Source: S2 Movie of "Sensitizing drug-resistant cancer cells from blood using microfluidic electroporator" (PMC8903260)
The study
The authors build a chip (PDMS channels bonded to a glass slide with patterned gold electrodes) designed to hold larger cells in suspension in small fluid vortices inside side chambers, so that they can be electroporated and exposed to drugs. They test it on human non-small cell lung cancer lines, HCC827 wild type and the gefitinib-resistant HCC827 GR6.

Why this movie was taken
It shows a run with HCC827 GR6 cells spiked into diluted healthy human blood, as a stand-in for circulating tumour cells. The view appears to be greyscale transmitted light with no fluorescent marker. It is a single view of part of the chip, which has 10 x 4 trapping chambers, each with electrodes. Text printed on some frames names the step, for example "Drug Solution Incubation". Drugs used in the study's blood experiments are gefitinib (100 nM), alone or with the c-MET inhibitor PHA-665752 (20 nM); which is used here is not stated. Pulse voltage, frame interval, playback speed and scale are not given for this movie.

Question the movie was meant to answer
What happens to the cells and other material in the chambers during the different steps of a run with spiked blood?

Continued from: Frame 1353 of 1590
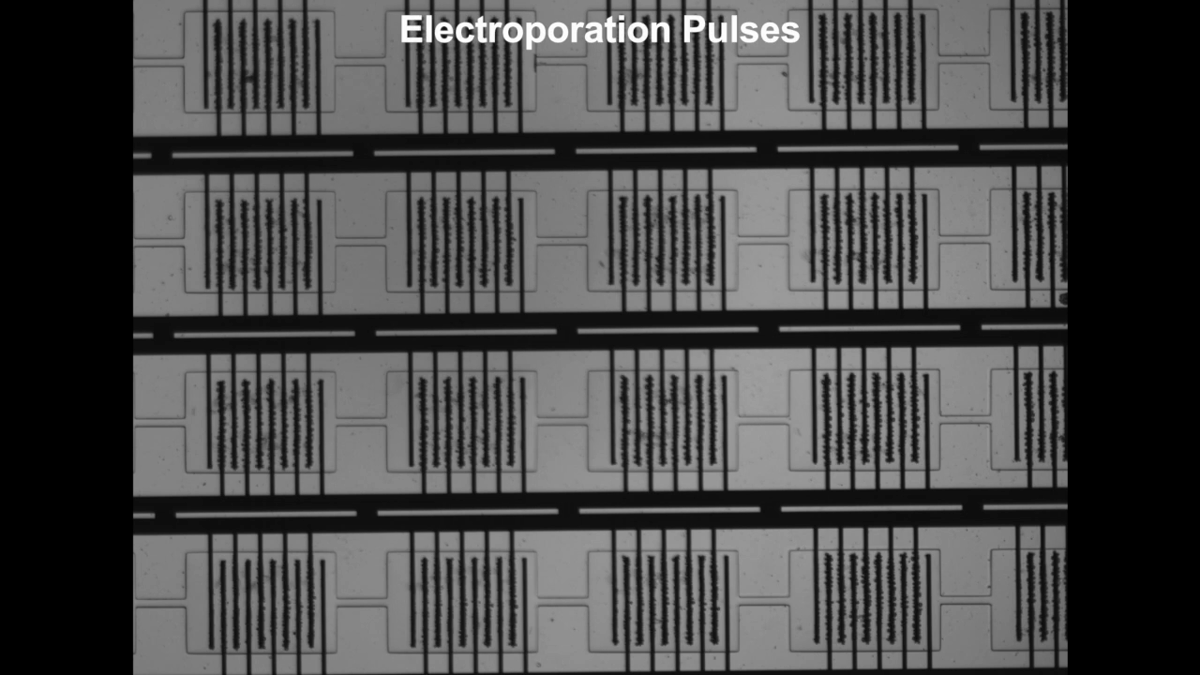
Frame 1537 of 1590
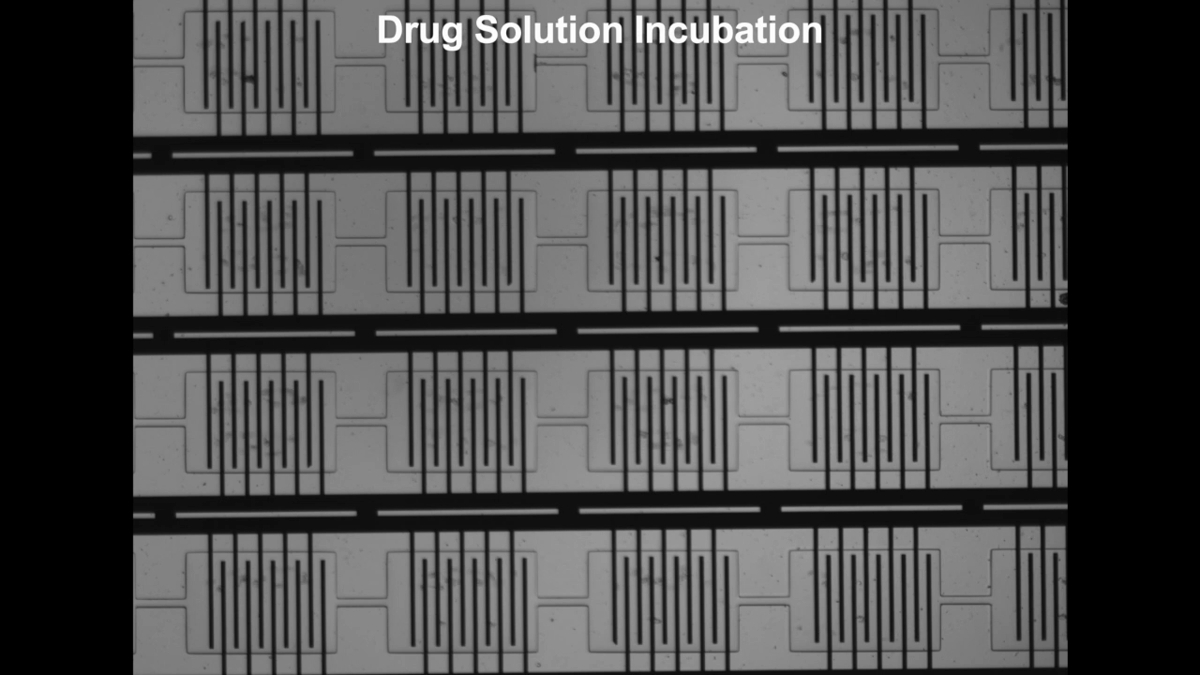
The retained cells take one more burst of current, the tenth, and are still orbiting as the drug step begins, so solution can be renewed around suspended cells. Bubbles line the inner fingers near frame 1383, their last traces clear soon after the drug caption appears, and no further fringes form. Ten evenly spaced bursts resemble the trains of pulses one second apart used in related vortex chips (PMC5357946).

Soft bodies keep changing position on both sides of the through-stream. The third row's first chamber stays as populated as before pulsing and the second row's second nearly empty. The top row's third and the third row's third look thinner, with roughly a half and a quarter less area covered by bodies. That could be a modest loss, broken-up clusters or fainter contrast, and the top row's third was already thinning before the pulses. There is no wholesale loss.

The fourth column's persistent beads also vanish soon after current stops, so most were bubbles, not the adherent cells or debris I had left open. The dark speck fixed on a finger in the second row's third chamber was there before blood entered, so it is residue, not a captured cell.

Drug probably reaches the vortices by mixing across the stream boundary, but arrival and uptake are invisible here. Gefitinib can cross intact membranes, so poration would at most speed its entry. In other work, killing takes hours to days, so intact-looking cells say nothing about drug response.

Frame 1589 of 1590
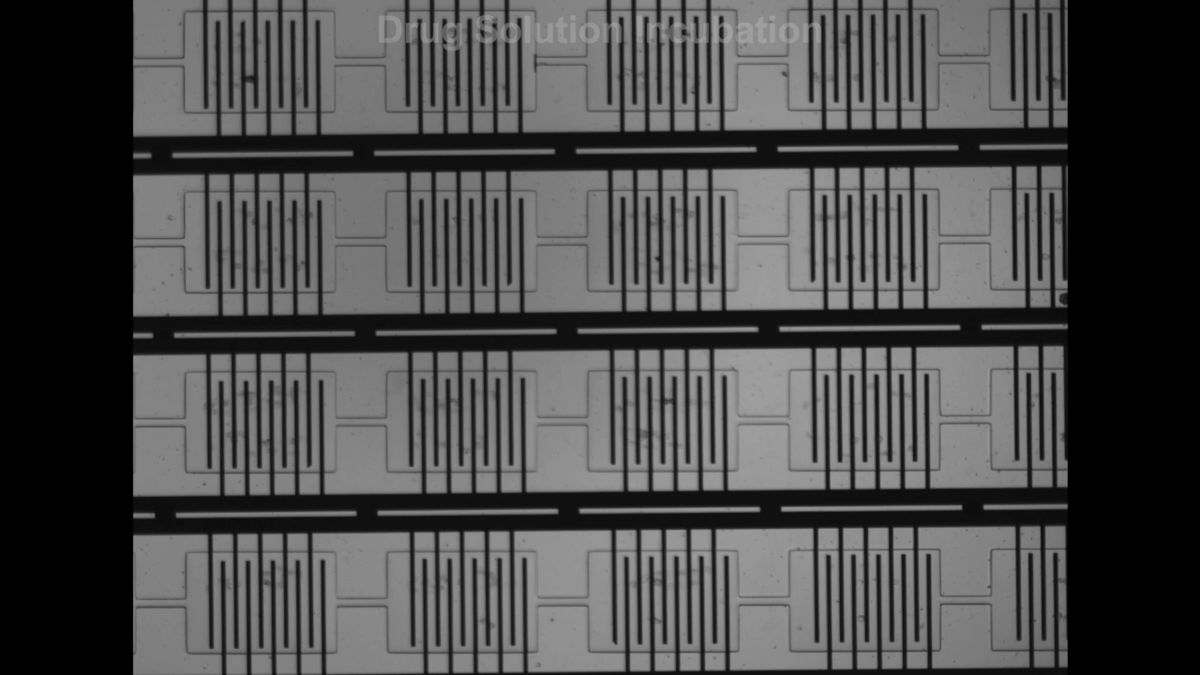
The retained cells keep orbiting to the end of the movie, so the vortices hold them through the part of the drug step shown. Soft bodies change position on both sides of the through-stream, while the third row's first and third chambers stay populated and its fourth keeps only a few that shift around. The top row's third chamber, once the fullest, has thinned further. No new gas, wholesale loss or clumping appears. The stuck residue and the object wedged at the top row's second outlet stay fixed amid moving cells.

Overall, most blood cells, probably red cells, washed out once buffer replaced blood. A sparse, larger population stayed through repeated gassing pulses and into drug exposure, with the patchy distribution seen after washing largely preserved. Continued flow probably held these cells by inertial lift while renewing the solution around them. Their identity as GR6 cells or leukocytes, poration, drug uptake and viability remain unshown, and the movie ends before any release for testing.

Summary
HCC827 GR6 cells in diluted blood flow through narrow channels into wider chambers, where recirculating vortices should retain larger cells. The chambers hold only stuck clumps at frame 121. Blood enters around frame 290–305 and fills the side vortices by 393, most of it probably red cells that are not stably trapped. Most loads then plateau up to 821, but objects lodging at two outlets abruptly change the top row (about 465) and the second row (about 508). During flushing, a clear front passes from first column to fourth by about 825 in the middle rows, and the vortices empty by about 850, leaving a sparse population of larger orbiting bodies. They remain in much the same arrangement at 1041. From 1113 to 1383, ten bursts of current, 30 frames apart, line the inner electrode fingers with probable electrolysis gas, which mostly clears between bursts. Soft bodies reappear after each clearing and still orbit through drug incubation (1537–1589). Inertial lift and continued flow probably hold them while solution is renewed. Frame numbers cannot be converted to real time throughout, because part of loading plays at 16-fold speed and cuts hide time.

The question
The movie answers this partly. It clearly shows what happens to the bulk material: blood cells fill the vortices (393–821), nearly all fine granular material washes out in buffer (825–850), and a sparse population of larger bodies persists. It also shows these bodies staying in the chambers through ten gassing bursts (1113–1383) and to the end of drug incubation shown (1589), without wholesale loss. The area they cover falls by roughly 15%, mostly in the top row's third and the third row's third chambers, which could be modest loss, broken-up clusters or fainter contrast. The movie does not show whether they are GR6 cells, leukocytes or clusters, nor poration, drug arrival, uptake or viability. The paper's S1 movie shows YOYO-1 signal rising along vortex orbits after pulsing, but that readout is absent here. Release is not shown.

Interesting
1. Retention is patchy: after washing, the third row's first chamber is well populated while the second row's second is nearly empty, despite earlier red-cell crowding elsewhere. Vortex strength may differ locally, or the strand lodged at that outlet may have disrupted capture. The pattern is fairly certain, its cause is not. Tracer beads and repeat runs with filtered blood would test it.

2. Gas forms at every burst, more heavily in the fourth column than in the bottom row's first chamber. The slightly heavier set of fingers swaps between bursts, which argues against fixed polarity. Cells may receive unequal electrical doses plus pH or oxidative stress. Gassing is likely, cell harm is a guess. Current recordings, pH dyes and per-chamber propidium iodide uptake, with a later viability stain, would separate these.

3. Lodged objects reset the vortices. A strand sits at the second row's second outlet (about 508–625): the second, third and fourth chambers thin as it arrives, and the downstream ones refill as it leaves. An object that wedges at the top row's second outlet (about 465) coincides with a surge of cells beside it and stays to the end. These could be fibres, clots or cell aggregates, and could mimic or remove tumour cells. Fibrin, CD41, CD45 and EpCAM staining, plus varied anticoagulant, would help.

